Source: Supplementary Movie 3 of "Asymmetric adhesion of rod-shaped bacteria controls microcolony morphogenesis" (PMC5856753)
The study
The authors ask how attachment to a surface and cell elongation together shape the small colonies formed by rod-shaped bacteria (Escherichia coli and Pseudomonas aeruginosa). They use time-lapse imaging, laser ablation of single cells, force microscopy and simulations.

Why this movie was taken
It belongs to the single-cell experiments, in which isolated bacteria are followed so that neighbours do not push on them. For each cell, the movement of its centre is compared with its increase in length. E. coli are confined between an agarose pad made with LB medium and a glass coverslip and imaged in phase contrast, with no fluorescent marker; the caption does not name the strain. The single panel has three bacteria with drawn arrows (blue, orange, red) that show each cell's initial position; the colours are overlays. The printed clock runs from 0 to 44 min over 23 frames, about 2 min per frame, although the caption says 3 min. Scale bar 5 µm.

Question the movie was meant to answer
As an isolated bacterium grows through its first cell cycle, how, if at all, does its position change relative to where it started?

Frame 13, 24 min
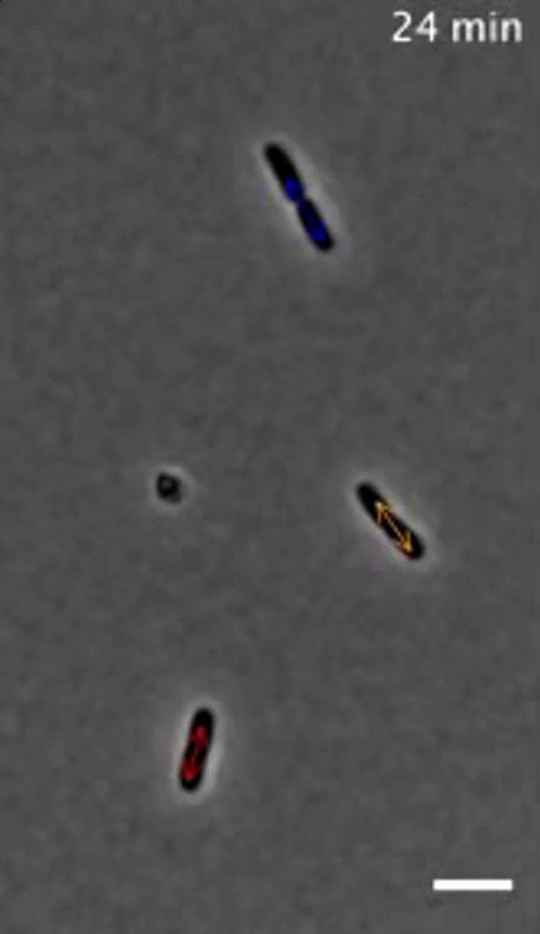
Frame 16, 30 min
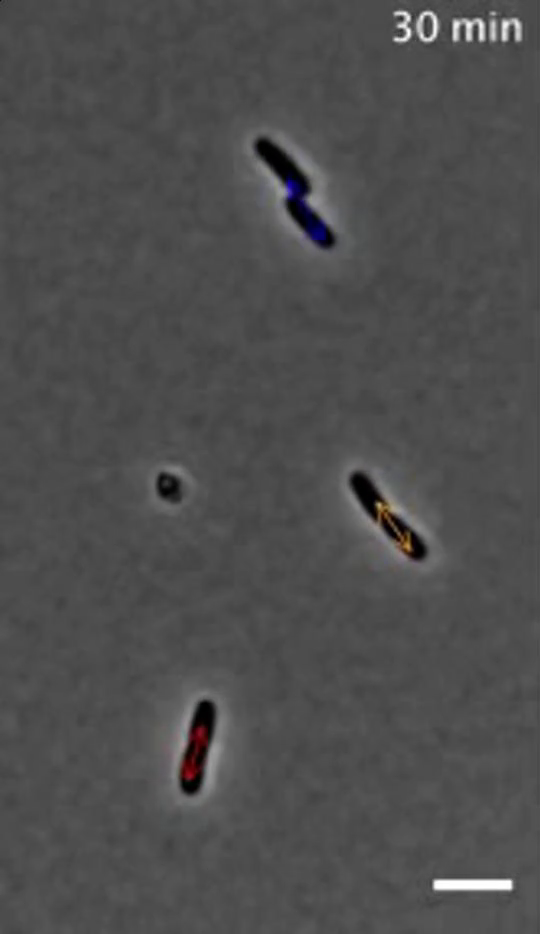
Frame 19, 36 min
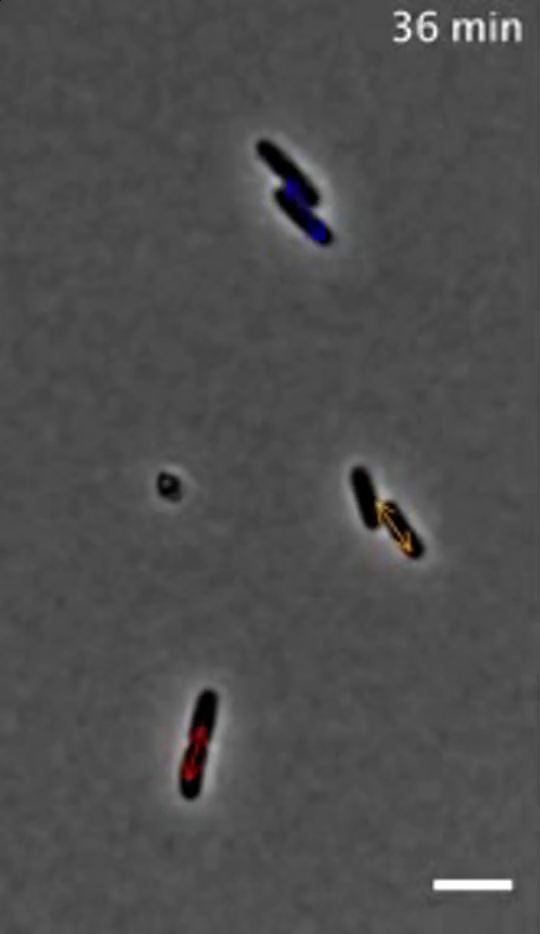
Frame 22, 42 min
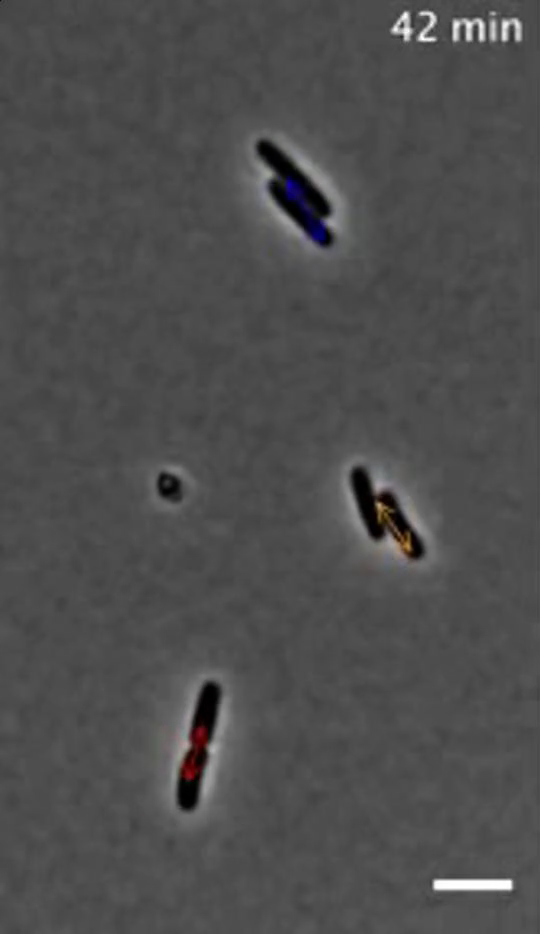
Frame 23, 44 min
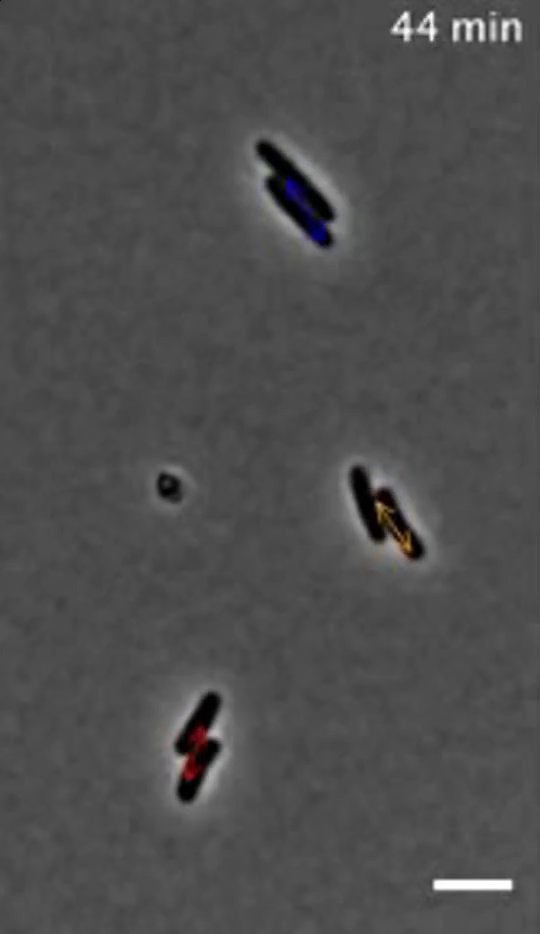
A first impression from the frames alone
The outer poles recoil inward at division, undoing most of the preceding 6 min of outward growth. Frames: the halves are joined and straight at 42 min. By 44 min the daughters overlap by nearly 2 µm, and the outer poles have retracted about 0.65 and 0.5 µm. That is about 1.15 µm of an 8 µm rod, close to the 1.3 µm it gained from 36 to 42 min and far more than growth can move a pole in 2 min. The middle founder's outer poles also draw about 0.7 µm closer at its division. Inference: the growing rod is under compression, stored in compliant adhesive tethers, in elastically dented agarose at the poles, or both. The septum holds this load and releases it when it fails. Mere separation, or new caps bulging out, would not pull old poles inward. The stored strain would have to persist for minutes rather than relax away.

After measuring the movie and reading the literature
Dividing bacteria spring back as the halves slip
In all six dividing E. coli founders measured under a gel pad, the two far ends moved inward as the daughters slipped past each other, quickly in five and slowly in one, which fits release of a squeeze built up by growth; the source paper already shows this event as daughter-cell reorganization.

No measurement here tests the cause: there are no force, stiffness, septum-cutting or unconfined-cell data for these divisions, and the only reduced-adhesion cell still recoiled. What follows is motion, plus inference.

An isolated rod between agarose and glass pushes its ends outward as it grows. In 6 of 6 founders measured, those ends moved inward at division; in 5 of 6 this was abrupt at the sampling used. The red founder in Movie 3 went from 7.23 to 8.49 µm between 36 and 42 min, then to 7.34 µm at 44 min, old poles inward by 0.54 and 0.63 µm. The result holds at three thresholds and the halves keep their lengths. Of the preceding 6-min gain, red lost 91%, orange 63%, and blue 47%, the last slowly over 12 min. The reader's 'most of the growth' thus fits two of three.

Movie 5 gives one founder at one frame per second: +0.05 µm in 14 s, -0.77 µm in the next 14 s, -1.34 µm in all. The first phase is about ten times the paper's 5 nm/s for elongation sliding; the last slow phase is not faster than it. In Movie 3 speed alone does not exclude growth; pole direction does. Movie 1's wild-type founder lost 0.55 µm.

The best reading is release of growth-generated compression when the septum stops acting as a strut, about 75%. Where it is stored is unsettled. The paper favours old-pole adhesion and shows a wild-type correlation between reorganization speed and asymmetry. Against adhesins alone, one Δ4adh founder recoiled by 0.40 µm, although less than the wild-type one, and in Movie 3 the most asymmetric founder recoiled least. One mutant cell and three founders cannot overturn that correlation.

The event and its proposed cause are the source paper's own: Fig. 2d, Supplementary Fig. 4d,e, Movie 5 and the text on buckling. Outer-pole retraction is a geometric face of it that I did not find stated. Supplementary Fig. 4e's speeds, up to several µm/s, exceed the 0.11 µm/s maximum in Movie 5's pole distance; I could not resolve this. Earlier work links side-by-side sliding on agar to the substratum (PMC2818839). What is left as new is a few displacement numbers and one suggestive mutant cell, for E. coli founders in these movies only.

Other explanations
(1) Elastic agarose resistance or local denting as a major store, not exclusive of the best explanation: about 35%. For: recoil in 1 of 1 Δ4adh founder (polysaccharides intact). Against: no lasting furrow after coverslip removal, which tests permanent furrows, not elastic dents. No stiffness test available. (2) Attraction or elastic surface material between daughters zipping them together: about 15 to 20% as main drive. For: late slow steps in Movie 5. Against: PMC2818839 saw no sliding in liquid, though it does not fully exclude sticky material made on agar. (3) Growth-driven sliding or bulging new caps: disfavoured by direction of old poles (6 of 6) and, in Movie 5 only, by speed; it may supply the late slow phase and much of the blue founder's slow slide. (4) Septum-wall crack energy (V-snapping): unlikely; about 10 ms elsewhere and E. coli separation described as gradual. (5) Drift, threshold or overlay: rejected. (6) Real shortening: rejected for red, half lengths kept.

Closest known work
Nearest: PMC5856753 (the source, opened): same event and proposed cause, quantified by centre-to-centre distance. Left as new: only the outer-pole displacements, their share of prior growth (91, 63, 47% in three founders) and the single Δ4adh recoil. PMC2818839 (opened in passages): E. coli daughters slide side by side on agar but not in liquid; attributes this to cell-substratum interaction; no outer-pole recoil in the passages read. PMC4208374 (opened in passages): agarose compression, friction and buckling in growing E. coli microcolonies, at colony scale and out of plane. PMC4999543 (opened in passages): fast mechanical daughter separation in Actinobacteria, a different mechanism and time scale.

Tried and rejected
First segmentations clipped the red cell's upper pole and split the blue cell at the overlay; redone with larger boxes and debris correction. Movie 2 crop clipped the upper pole, redone. A check used 46 px for a 45 px bar; corrected in a check. In Movie 5 the lower-pole point jumps about 3 px sideways at 14 to 15 s as the farthest-pair corner switches, so pole distance is the safer number. Movie 4 was only viewed; the Movie 6 sheet (frames 1 to 15) showed no division. Scale in Movies 1 and 2 assumes a 10 µm bar per caption. Earlier version gave 0.56 µm for the Movie 1 loss; the measured lengths give 0.55 µm. Literature searches found no separate report of pole recoil: weak evidence of absence.

